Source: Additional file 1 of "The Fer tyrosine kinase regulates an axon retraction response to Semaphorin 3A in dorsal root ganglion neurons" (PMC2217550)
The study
The authors culture dorsal root ganglia (DRG) from mouse embryos that are wild type or carry mutations in the tyrosine kinases Fer or Fps/Fes, add the guidance protein Semaphorin 3A (Sema3A), and test whether these kinases take part in the axons' response.

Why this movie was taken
It is the wild-type control, representative of the recordings in which axon ends were tracked by hand. DRG from embryonic day 14 mice were grown on Matrigel for 18-24 h with NGF to induce axon outgrowth; Sema3A (0.53 µg/mL) was then added with NGF still present. Single panel, transmitted light (Hoffman modulation contrast, 20x objective), grey-scale, with no fluorescent marker. Images were captured every 90 s, in recordings of 2.5-3 h after Sema3A; the file has 59 frames. No clock or scale bar is visible in the first and last frames, and it is not stated whether the first frame is the moment of Sema3A addition or whether every captured image is included.

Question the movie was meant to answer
How do the ends and lengths of wild-type DRG axons behave over time after Sema3A is added?

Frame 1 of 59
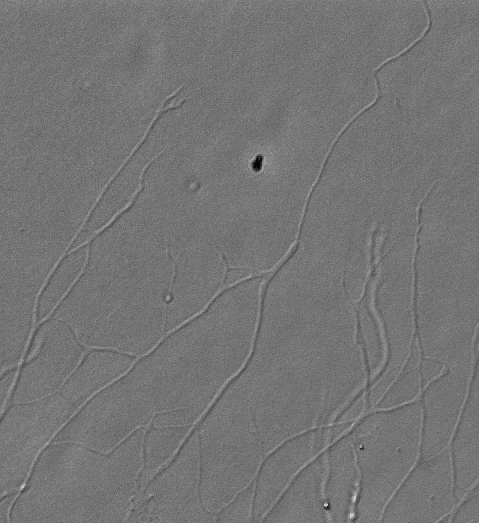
These are sensory axons from embryonic dorsal root ganglia, with their cell bodies apparently outside the field. At this age, NGF acting through TrkA supports axon growth, mainly in future pain- and temperature-sensing neurons, while integrins grip the laminin-rich Matrigel. At each tip, a growth cone uses dynamic actin to explore and adhere, and microtubules advance behind it to consolidate new shaft. Sema3A opposes this: in other work, it signals through neuropilin-1 and plexin-A to disrupt growth-cone actin and adhesion and favour contractility, and it collapses growth cones of embryonic mouse DRG axons grown with NGF (PMC4102519), so axons may stall or retract. This wild-type control asks how far, and how uniformly, the ends respond while NGF is still present.

For now the arbor is extended and largely intact. Axons run roughly in parallel away from the presumed ganglion side, join into thicker bundles that split again distally, and are linked by fine side branches. Several ends lie in open matrix, one splayed into short prongs, others tapering to thin tips; the longest axon, which continues the thick central shaft, leaves the field and hides its end. A granular patch already lies at the ganglion-side end of that shaft, and a short bundle to the right of it is already beaded, so some roughening predates any change seen here. No broad, spread growth cones are resolved, but low-contrast lamellae could be missed, and Sema3A may already be present, so this frame alone cannot distinguish growing tips from newly collapsed ones.

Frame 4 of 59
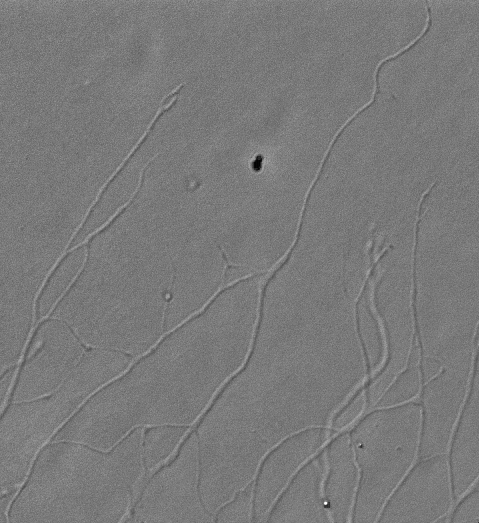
The arbor has begun to withdraw its finest processes while the main shafts hold, consistent with an early Sema3A response, although the addition time is unknown. Two faint ends beside the bundled axons near the ganglion side retreat steadily until they are no longer seen beyond the crossing shafts. Thin side branches shorten or disappear, and one cross-link between neighbouring axons thins and seems to break.

Where a side branch had pulled an axon into a kink, the shaft now follows a smoother curve, suggesting that adhesion was lost and the shaft's own tension straightened it. Thin branches probably go first because they depend on actin and small adhesions and hold few stable microtubules. The splayed end has drawn its prongs together without moving back, and other distal ends hardly move, so tip shape changes here before length does. Protrusion has not stopped: the straight axon toward the right raises a fine side sprout, and its branched neighbour's prong becomes longer and firmer. Ordinary branch turnover could therefore explain some of the losses, although they outnumber the gains.

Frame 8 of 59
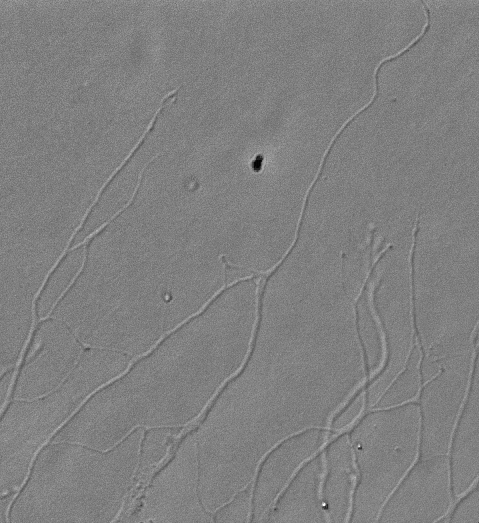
Withdrawal now reaches the end of a main axon, so the response is no longer confined to fine branches. The free-ended axon toward the right first thins along its bent terminal stretch, then its visible end draws back and the remaining tip lies in line with the shaft. That order suggests adhesion failed before contractile tension pulled the end in, as expected if Sema3A weakens integrin grip and raises actomyosin pull. Other ends respond less: the formerly splayed one slips back slightly, and its neighbour barely moves. One short forked branch shrinks to a hook with a rounded tip, while fine processes appear beside the retracting axon's shaft, so NGF-supported protrusion may persist locally.

On the thick central axon, a lumpy, granular front advances distally from the ganglion side, roughening the shaft behind it. A glial precursor or other non-neuronal cell crawling along the axon is likely; another axon's growth cone or spreading varicosities are possible. The shaft beyond stays smooth, arguing against wholesale degeneration.

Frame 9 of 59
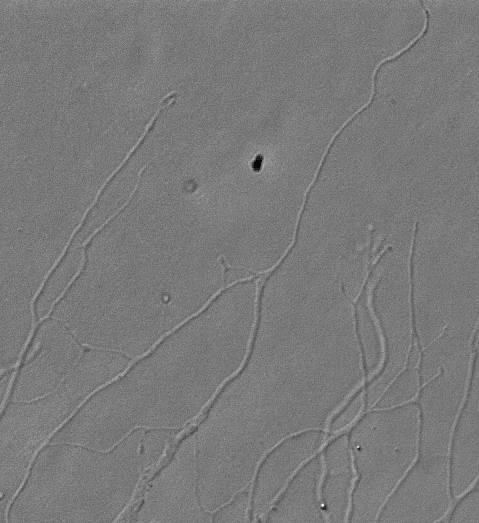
Withdrawal now reaches the left-hand pair of axons while the thick shafts stay in place. The shorter axon of the pair loses its faint, tapering end and stops at a blunter tip farther back. Its oblique connection to the longer neighbour also fades almost completely, leaving one smoother path. This fits a thin contact losing grip under tension, as Sema3A-driven adhesion loss would allow. The longer axon's end only curls into a small hook and slips back slightly.

Elsewhere, a fine process beside the right-hand bundle shortens toward a fork on its parent axon, and several thin cross-links fade or break. The response is not pure loss: a side branch on the right-hand retracting axon becomes longer and clearer, suggesting that NGF-supported protrusion continues locally, although a process straightening or coming into focus could look similar. The granular front on the central axon barely advances.

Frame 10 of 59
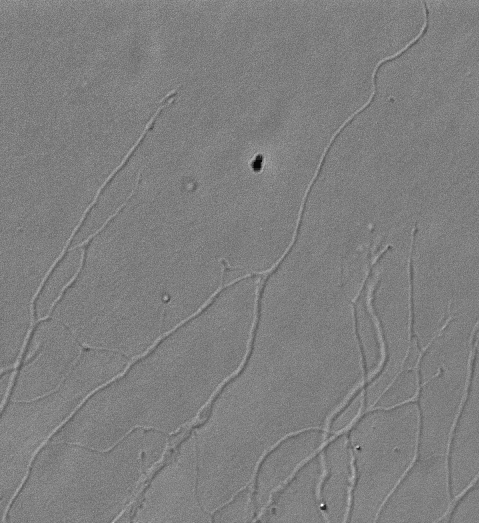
The axons are still losing their thinnest ends while at least one branch grows, so the response to Sema3A remains uneven even within a single arbor. The shorter axon of the left-hand pair thins over its terminal stretch, and its faint tip sits only slightly farther back. Its oblique link to the longer neighbour is clearly visible again, so the earlier fading was probably a change in contrast or focus, not lost contact.

A fine side branch in the right-hand group no longer visibly joins its fork, leaving a bare kink in the parent shaft. The straight axon beside it slips back slightly and ends in a small knob, as a collapsed growth cone might. Yet this axon's upper side branch lengthens and sends out a fine process, strengthening the case for continued NGF-supported protrusion.

A second granular stretch becomes more obvious on a neighbouring bundle near the ganglion side. Migrating non-neuronal cells could explain both, but no cell body is resolved.

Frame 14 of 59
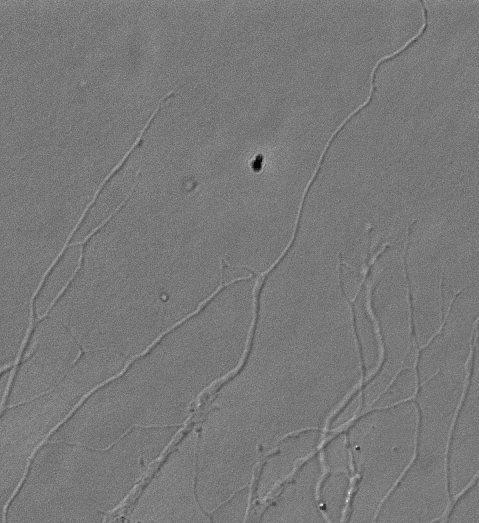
The long straight axon in the right-hand group collapses and recovers within this short interval, so Sema3A's effect on a main axon can be brief while NGF remains. Its visible end first thins, then by frame 12 lies far back along the shaft, well behind its knobbed position; by frame 14 it has grown out again along the same line almost to where it was. Quick regrowth on the old path suggests that a membrane tether or adhesive trail remained. Other tips change less: the longest left-hand axon loses its hook and tapers with little net retreat, while a swelling slips back along its shaft. A lower right-hand side branch loses its terminal knob, but the upper one extends again. The branch I reported lost from its fork is clearly attached again, so it probably faded from view or regrew.

Near the ganglion side, granular roughening appears on the arched bundle beside the central axon, which becomes lumpy, then ragged with a small knob at its bend. The central axon's front creeps distally and bears short lateral protrusions. Several fronts with protrusions fit migrating glial precursors or follower growth cones, but shaft blebbing or fraying as axons lose grip on one another is also possible. Smooth shaft ahead of the central front still argues against general degeneration.

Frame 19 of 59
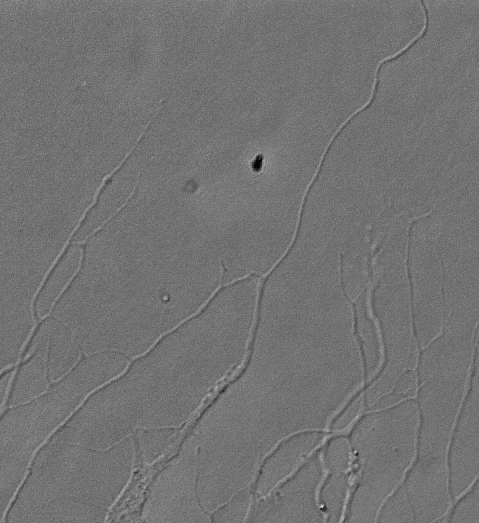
Several distal ends are now withdrawing, while cells probably migrate along the shafts; in other work, Schwann cells migrate along axons in ganglion explants (PMC3445819). The longest left-hand axon's tip slips back modestly, but its swelling travels much farther toward the ganglion and leaves a thinner strand. Retracting axoplasm gathering in a bulb would explain this, as could one axon withdrawing along another. In the right-hand group, the branched axon's pronged end loses the swelling at its fork and thins into faint prongs. The straight axon's upper side branch withdraws its thicker prong, while a hair-thin one beside it keeps its reach. Yet the straight axon itself extends its tip and turns sideways, so ends are not synchronised even within one group.

The granular front on the central axon keeps creeping distally as a spindle-like mass, and a broad, granular sheet spreads into view behind it. This favours migrating glial precursors, though identity remains unproven. The arched bundle, ragged earlier, becomes smoother again, which weakens my suggestion of shaft blebbing or fraying there; beading on the bundle beside it persists and remains ambiguous.

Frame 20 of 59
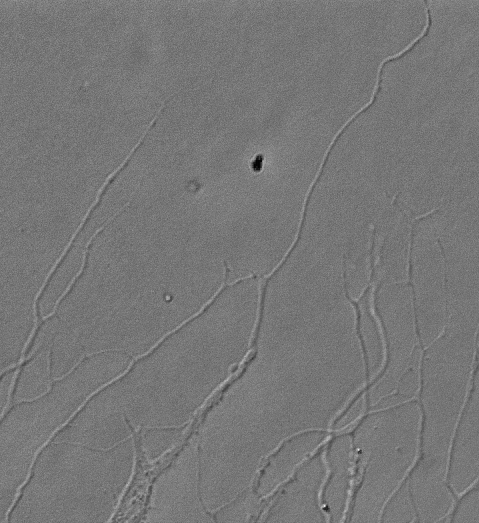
The arbor loses lateral links on one side while tips branch and extend on the other, so Sema3A has not imposed uniform retreat. In the left-hand pair, the shorter axon loses its oblique link to the longer neighbour and its end draws back. The kink at that junction also relaxes, so real detachment under tension is likelier this time than fading contrast. A thin strand near the base of the pair largely disappears, while the longer axon's swelling flattens.

In the right-hand group, the long straight axon turns its bent end into a fork, and the hair-thin prong of its upper side branch lengthens. Both fit NGF-supported protrusion. A faint strand also seems to bridge the straight axon to its branched neighbour, and the shaft bends slightly where the strand meets it, so a new axon-axon contact may be forming.

The granular mass on the central axon becomes slimmer and gains a rounded bulge while its front advances little; the broad sheet behind extends a pointed process, as a migrating glial precursor could. The arched bundle is lumpy again, so its earlier smoothness was temporary and does not argue against shaft blebbing.

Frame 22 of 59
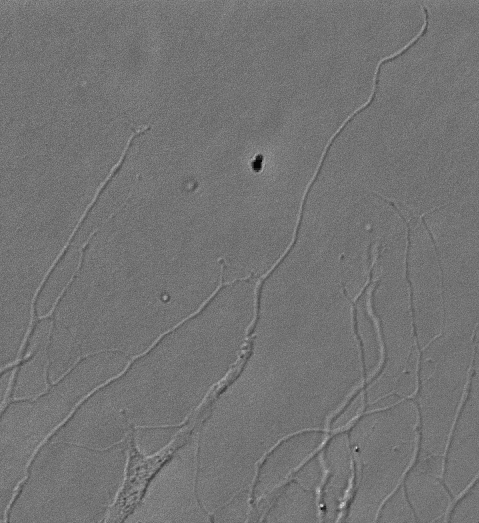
The longest left-hand axon now retracts in a burst: its tapering end draws well back in one frame step, becomes blunt, then holds and puts out short sideways prongs. Sudden release of adhesion under actomyosin tension would explain such a quick, brief pull. The longest axon, whose end had been hidden, now appears to end just inside the field, so it too is probably withdrawing. In the right-hand group, the formerly splayed end and the nearby fork prong shorten, each leaving a small bead near its old tip, probably membrane still stuck to the matrix.

Protrusion continues nearby: the long straight axon lengthens its fork, and its upper side branch reaches that fork and appears to contact it, though the two may only overlap.

The granular mass on the central axon creeps forward behind a knobbly front, while the sheet behind becomes compact and its pointed process shrinks, still consistent with a migrating cell. The arched bundle has smoothed again, so its roughening is reversible rather than progressive degeneration.

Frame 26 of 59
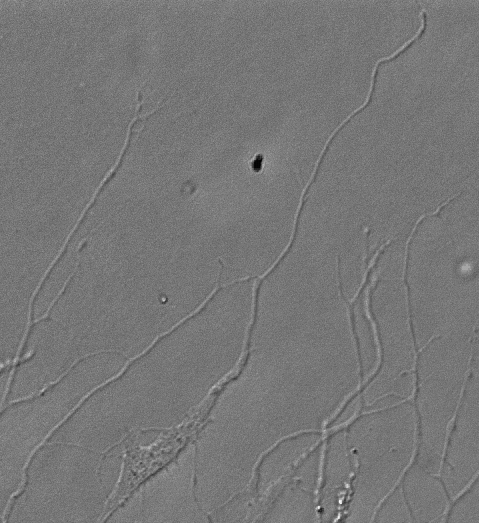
Retracted ends are now rebuilding while other branches collapse, so Sema3A's effect is locally reversible with NGF still present. The longest left-hand axon, blunt after its burst, sends forward a fan of fine prongs, then holds. Its shorter neighbour shrinks and leaves a bead beyond its tip; a link beneath it disappears, and the remaining strand relaxes into a smooth curve.

In the right-hand group, the long straight axon keeps one fork prong, which lengthens, and loses the other. Its upper side branch parts from the fork and withdraws steadily to a stub, so any contact was brief. The formerly splayed end and nearby fork prong regrow toward their beads, perhaps along residual adhesive membrane.

The central axon's granular front retreats and merges with the broad sheet, which spreads distally with short edge spikes. One migrating glial precursor shortening its leading process is likely; the re-exposed shaft is smooth. A short bundle nearer the ganglion becomes strongly beaded, possibly through local blebbing or degeneration.

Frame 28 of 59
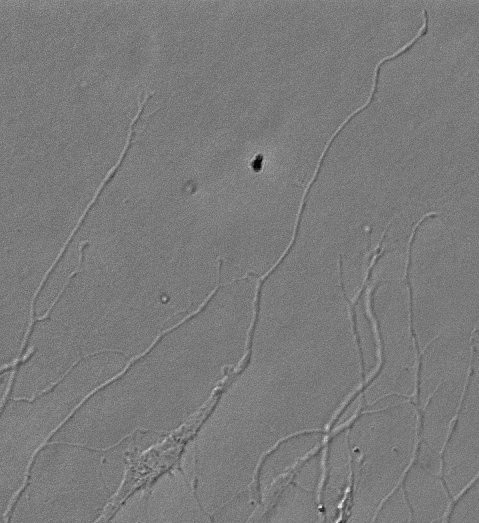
Axon ends go on switching between withdrawal and repair. The long straight axon in the right-hand group first thins its remaining fork prong, then loses it, leaving a hooked end with a faint trailing strand. The formerly splayed end thins again behind a small swelling. Both changes fit axoplasm being drawn back as adhesion weakens, while the shafts hold. The side connection joining the central axon also narrows to a faint strand, probably as part of it withdraws.

Protrusion persists: the straight axon extends a new lower side branch, and the shorter left-hand axon again runs continuously to its bead. It either regrew along residual membrane or kept an unresolved tether, so my earlier picture of an isolated bead may be wrong.

The granular cell on the central axon narrows and pushes a knobbly, looped process distally again. Such reversible extension and shortening further supports a migrating glial precursor, though its identity remains unproven.

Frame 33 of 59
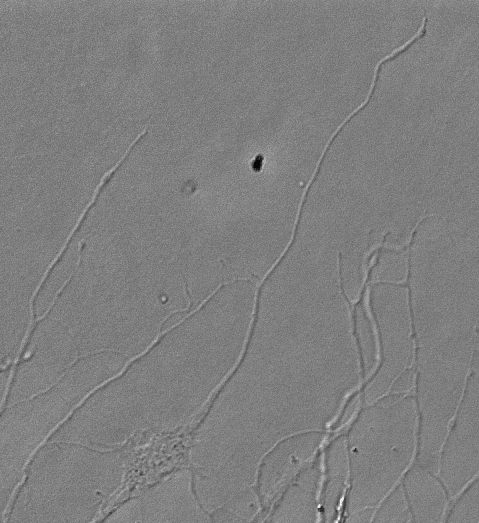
The longest left-hand axon resumes its retreat. Its fan of prongs folds into a bent tip trailing a faint strand, then clears to a single taper well behind its old position, while the swelling farther back, which stays almost in place, becomes more prominent. The rebuilt end probably never gained firm adhesion, so contractility pulled axoplasm back again. The straight right-hand axon loses its recent lower side branches, and its hooked end thins.

Contacts between axons strengthen as tips weaken. The cross-link between the straight axon and its branched neighbour, only faint until now, thickens into a clear strand, and the branched axon's formerly splayed end turns sideways above it and appears to reach the straight axon too, although overlap could look the same. The axon joined to the central one raises a new branch, while a small sprout on the longest axon soon shrinks to a bead.

The granular cell withdraws its process along the central axon and becomes broader and more compact. The uncovered shaft is intact and loses its kink, suggesting that the process had been pulling on it. Nearer the ganglion, another granular region spreads fine spikes, probably a second non-neuronal cell.

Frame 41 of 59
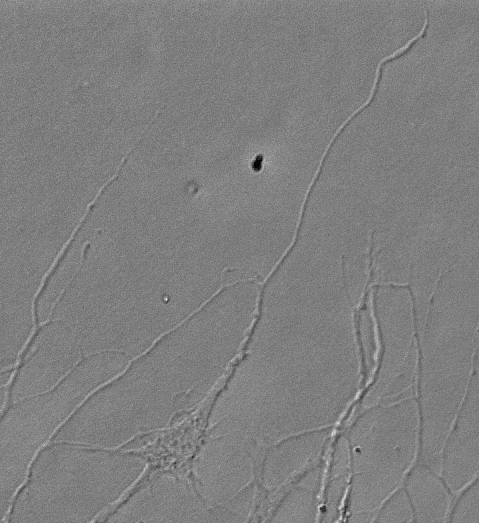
The granular cell on the central axon now looks like it is migrating. It pushes a lumpy process distally again, with the front advancing in steps toward the branch point, while its body shifts forward, pulls into an angular shape with fine spikes and uncovers smooth shaft behind. The axon bends where the front passes, so the process is probably pulling on it. This makes a glial precursor likelier than axon blebbing, though its identity is still unproven.

Axon ends remain unstable. The straight right-hand axon loses its hooked end back to its cross-link, yet sends up a thin new branch from lower on its shaft. The formerly splayed end gathers into a thick, blunt tip, then puts out fine prongs. On the left, the longest axon's swelling slips back while a hair-thin process reaches beyond its previous end: axoplasm withdraws as actin-based protrusion probably resumes. The axon joined to the central one loses its looped side branch. Sema3A has still not driven all the ends into sustained retreat.

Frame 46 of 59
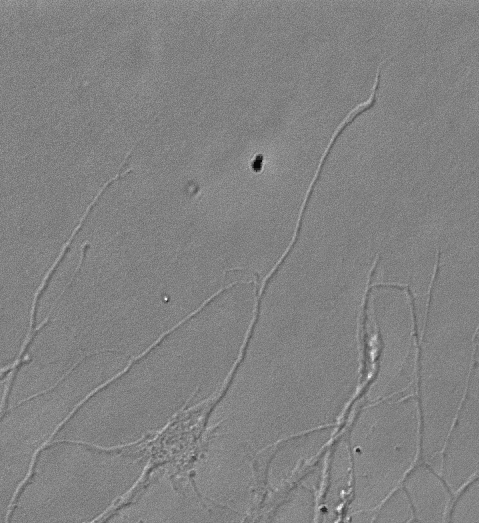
Retraction now reaches the longest axon. A swelling forms along its bent terminal stretch and moves back while the tip first holds; then the end draws in quickly and the bend straightens, leaving a faint point beyond a thicker shaft. Loss of adhesion under actomyosin tension would release the end and collect its axoplasm behind it. The longest left-hand axon also loses its hair-thin extension, ending in a short fork farther back.

In the right-hand group, a side prong disappears and one thick strand empties distally into a lumpy mass that then stays put, leaving only a thin trace ahead. An axon withdrawing along its neighbour is likely, but local degeneration remains possible. A thin branch nearby still straightens and extends slightly, so protrusion persists.

The granular cell rapidly pulls its process back to its body, exposing smooth axon that straightens as it leaves. This supports traction on the axon, but the cell is still exploring back and forth rather than migrating steadily outward.

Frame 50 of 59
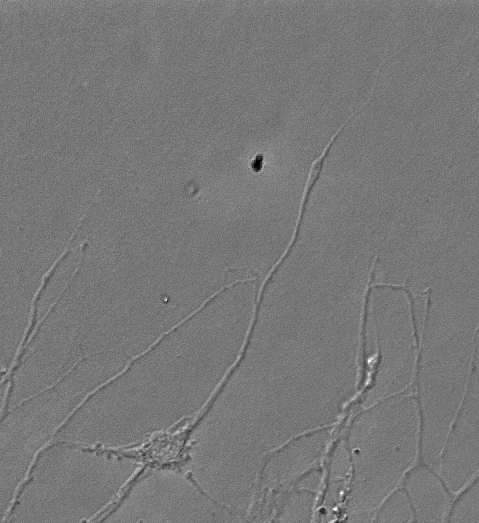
Two of the longest axons are now in sustained retraction, probably drawing their axoplasm back faster than their outer membrane can let go of the matrix. On the longest axon, the swelling travels steadily toward the ganglion, leaving a thin strand that still follows the old bent path. The longest left-hand axon likewise thins from its tip over a long stretch. Such trailing strands suggest patchy residual adhesion rather than one clean detachment. Near its shorter neighbour's base, the kink disappears and their junction shifts toward the ganglion, as shafts peeling apart under tension would do.

In the right-hand group, the recently straightened branch shortens back to the thin link that already tied it to the straight axon; that link then thickens and tilts, as if tension or growth had shifted onto it. The lumpy mass there shrinks and slips back; it did not stay put as I said, which favours axon withdrawal.

The granular cell first holds, then abruptly contracts, losing most of its spikes while its body draws back about as far as it had earlier advanced. Its flank along the side connection turns lumpy, either a new process or, more probably, the blebbing remains of the taper it already had there. Glial identity is still unproven.

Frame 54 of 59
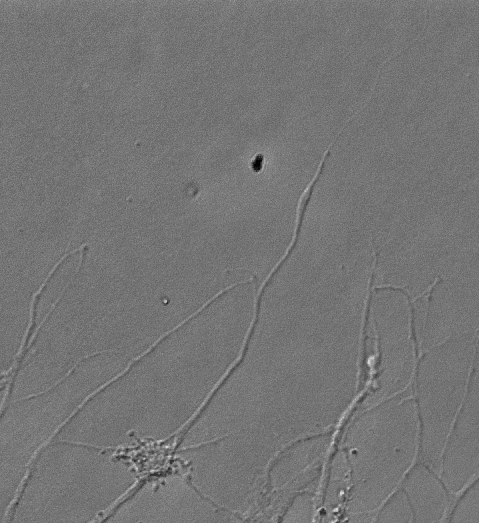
Long axons keep retracting while new processes still form, so Sema3A has not abolished NGF-supported protrusion. On the longest axon, the thick end and its swelling slip farther toward the ganglion, quickly at first; then the thick end almost stops, still trailing a thread along the old path. The longest left-hand axon loses its terminal strand, leaving a path that bends into its neighbour's beaded end. That contact may be anchoring what remains.

The granular cell draws its lumpy flank off the side connection and rounds up with knobby blebs, probably as contractility exceeds adhesion. The bared connection thins and appears to part from the neighbouring axon, whose kink relaxes as tension would predict.

A fine process lengthens from the cell's opposite side, though it could belong to the cell or the axon. In the right-hand group, the sideways branch extends again and a thin new link reaches toward the outermost axon.

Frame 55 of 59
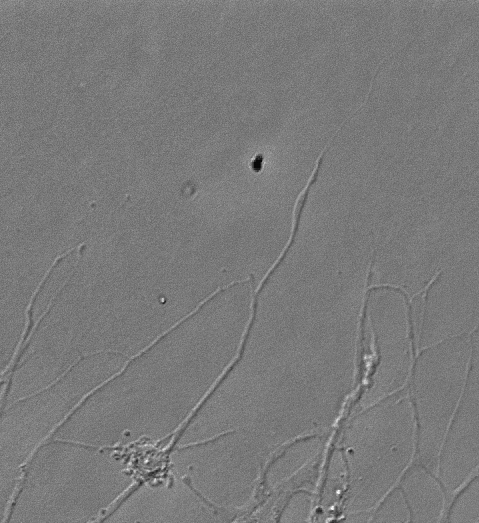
The arbor is trading contacts, losing some and making others, while its longest axon pauses. That axon's thick end barely moves, and its trailing thread still marks the old path, so some residual adhesion probably persists under tension.

The thin branch between the left-hand pair and the axon joined to the central one lengthens and appears to meet that axon's shaft. In the right-hand group, the new link now seems to join the outermost axon, which kinks at the junction as if pulled. NGF-supported protrusion therefore continues late in the recording, though overlap could mimic contact. Nearby, the arched side branch fades where it met the thick shaft, the lumpy mass stretches into a beaded column, and the shaft below becomes crooked, as slackening or local contraction might cause.

The granular cell contracts further. It pulls blebs away from the knobbed strand beside it and again loses visible continuity with it; a similar gap opened and closed a few frames earlier, so this contact is probably unstable rather than newly broken. The fine process on the cell's other side lengthens slightly.

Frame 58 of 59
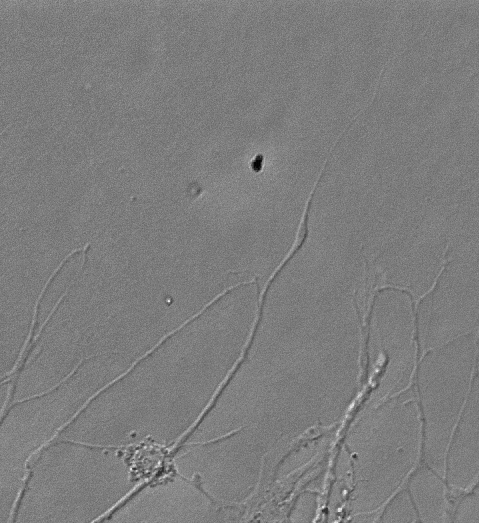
The longest axon resumes its retreat while other ends still sprout, so the opposing effects of Sema3A and NGF probably persist late into the recording. The longest axon's swelling slides toward the ganglion, and its thick end thins behind the trailing thread, which marks where membrane still grips.

In the right-hand group, the lumpy strand loses its thin trace and straightens into a blunt column, supporting axon withdrawal. The side connection beside it separates from the thick shaft. Meanwhile, the branched axon on the other side of the arch puts out several fine prongs, and the fork beyond the straight axon lengthens.

The branch from the left-hand pair loses its visible contact with the joined axon, whose kink relaxes, so that contact had probably borne tension. Near the thick shaft, the arched branch turns ragged above a spreading granular sheet, possibly another non-neuronal cell.

The granular cell compacts, and the strand I reported as parted now reaches it again; the contact has probably re-formed.

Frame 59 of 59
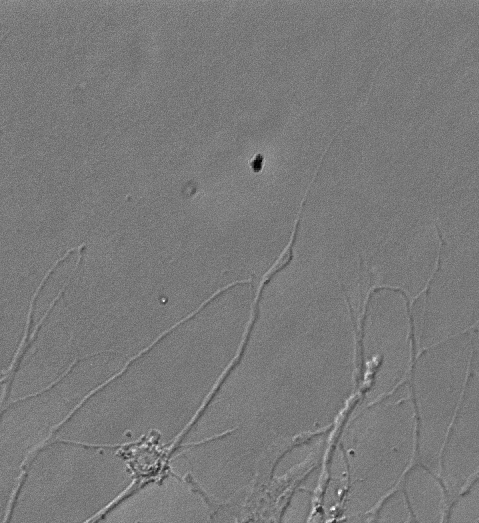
The longest axon is still retracting when the movie ends, even as a nearby end extends, so wild-type axons show no single response here. Its swelling slides well back toward the ganglion in one frame step, and the shaft beyond it thins to a fainter, straighter thread. Axoplasm is probably being pulled inward by actomyosin faster than the last adhesions release.

In the right-hand group, the tip of the fork beyond the straight axon lengthens clearly, fitting persistent NGF-supported protrusion, while the branched axon's fine prongs persist without a clear gain. The lumpy strand turns crooked and knobbly, as a slackening, withdrawing axon might, though local degeneration remains possible. The side connection I reported as separated again runs to the thick shaft, so it either regrew or never fully parted. The arched branch smooths and gathers a swelling, again showing that its raggedness is reversible.

The granular cell stays compact and knobbly, its identity unresolved. Most main shafts remain continuous, arguing against wholesale degeneration.

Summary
NGF keeps these sensory axons growing, while Sema3A, acting in other work through neuropilin-1 and plexin-A, weakens growth-cone adhesion and favours contraction. Times are uncertain: at 90 s per frame the file spans 87 min, but about 3 min per frame would better fit a 2.5-3 h recording (both given below, from frame 1). Fine side branches thin or disappear first, by frame 4 (about 5 or 9 min), and free ends draw back by frame 8 (11 or 21 min). The straight right-hand axon collapses by frame 12 (17 or 33 min) and regrows within a few frames. The longest left-hand axon retracts in a burst at frame 21 (30 or 60 min) and rebuilds prongs by frame 26 (38 or 75 min). It then retreats again, and the longest axon begins a large withdrawal by frame 44 (65 or 129 min) that continues, with a pause, to the end. Right-hand ends alternate between retreat and sprouting. Most main shafts stay continuous, while a granular cell repeatedly extends and contracts along the central shaft and ends close to where its body first came into view.

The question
The movie answers this partly. Wild-type ends mostly stall or retract, but in uneven, partly reversible bouts. The two longest visible axons shorten most: compare frames 1, 26, 50 and 59. Between frames 43 and 59 the longest axon's thick end gives up roughly 70% of its visible path beyond the branch point. The straight right-hand axon draws back by frame 12, is out again by frames 20-26, loses its end back to a cross-link by frame 36, and has a lengthening fork beyond it by frame 59, so retraction is neither synchronous nor universal. Net length is harder to judge, because the longest axon starts outside the field, some axons overlap, and a trailing thread may or may not count as the end. Without a pre-Sema3A period or untreated control, the movie cannot show that Sema3A caused these changes. The companion Fer-mutant recording also shows early loss of ends and later extension, so partial recovery is not by itself a wild-type trait.

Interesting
1. The longest axon's swelling moves inward while a thread keeps its old path (frames 44-59). Axoplasm may withdraw before membrane adhesions release. The sequence is clear, the mechanism a guess. Imaging membrane, tubulin and paxillin markers, with and without blebbistatin, would test it.

2. The granular cell extends along the shaft that continues into the longest axon, retracts and rounds up, and axons bend or straighten with it (frames 26-59). It may be a glial precursor pulling on them, and perhaps itself responding to Sema3A; in other work, Schwann cells migrate along axons (PMC3445819). Traction is moderately likely; identity is unproven. Sox10 labelling, traction microscopy and cell ablation would test this.

3. Joined ends seem to persist. A cross-link between the straight and branched right-hand axons first appears faintly at frame 20 and thickens by frame 32; the straight axon then loses everything beyond it but holds there as an arch. The left-hand axon's remaining end likewise sits at its neighbour's bead (by frame 54). Axon-axon adhesion may resist retraction. Confidence is low, since overlap mimics contact. Sparse labelling, cutting links and blocking L1 or NCAM would test it.

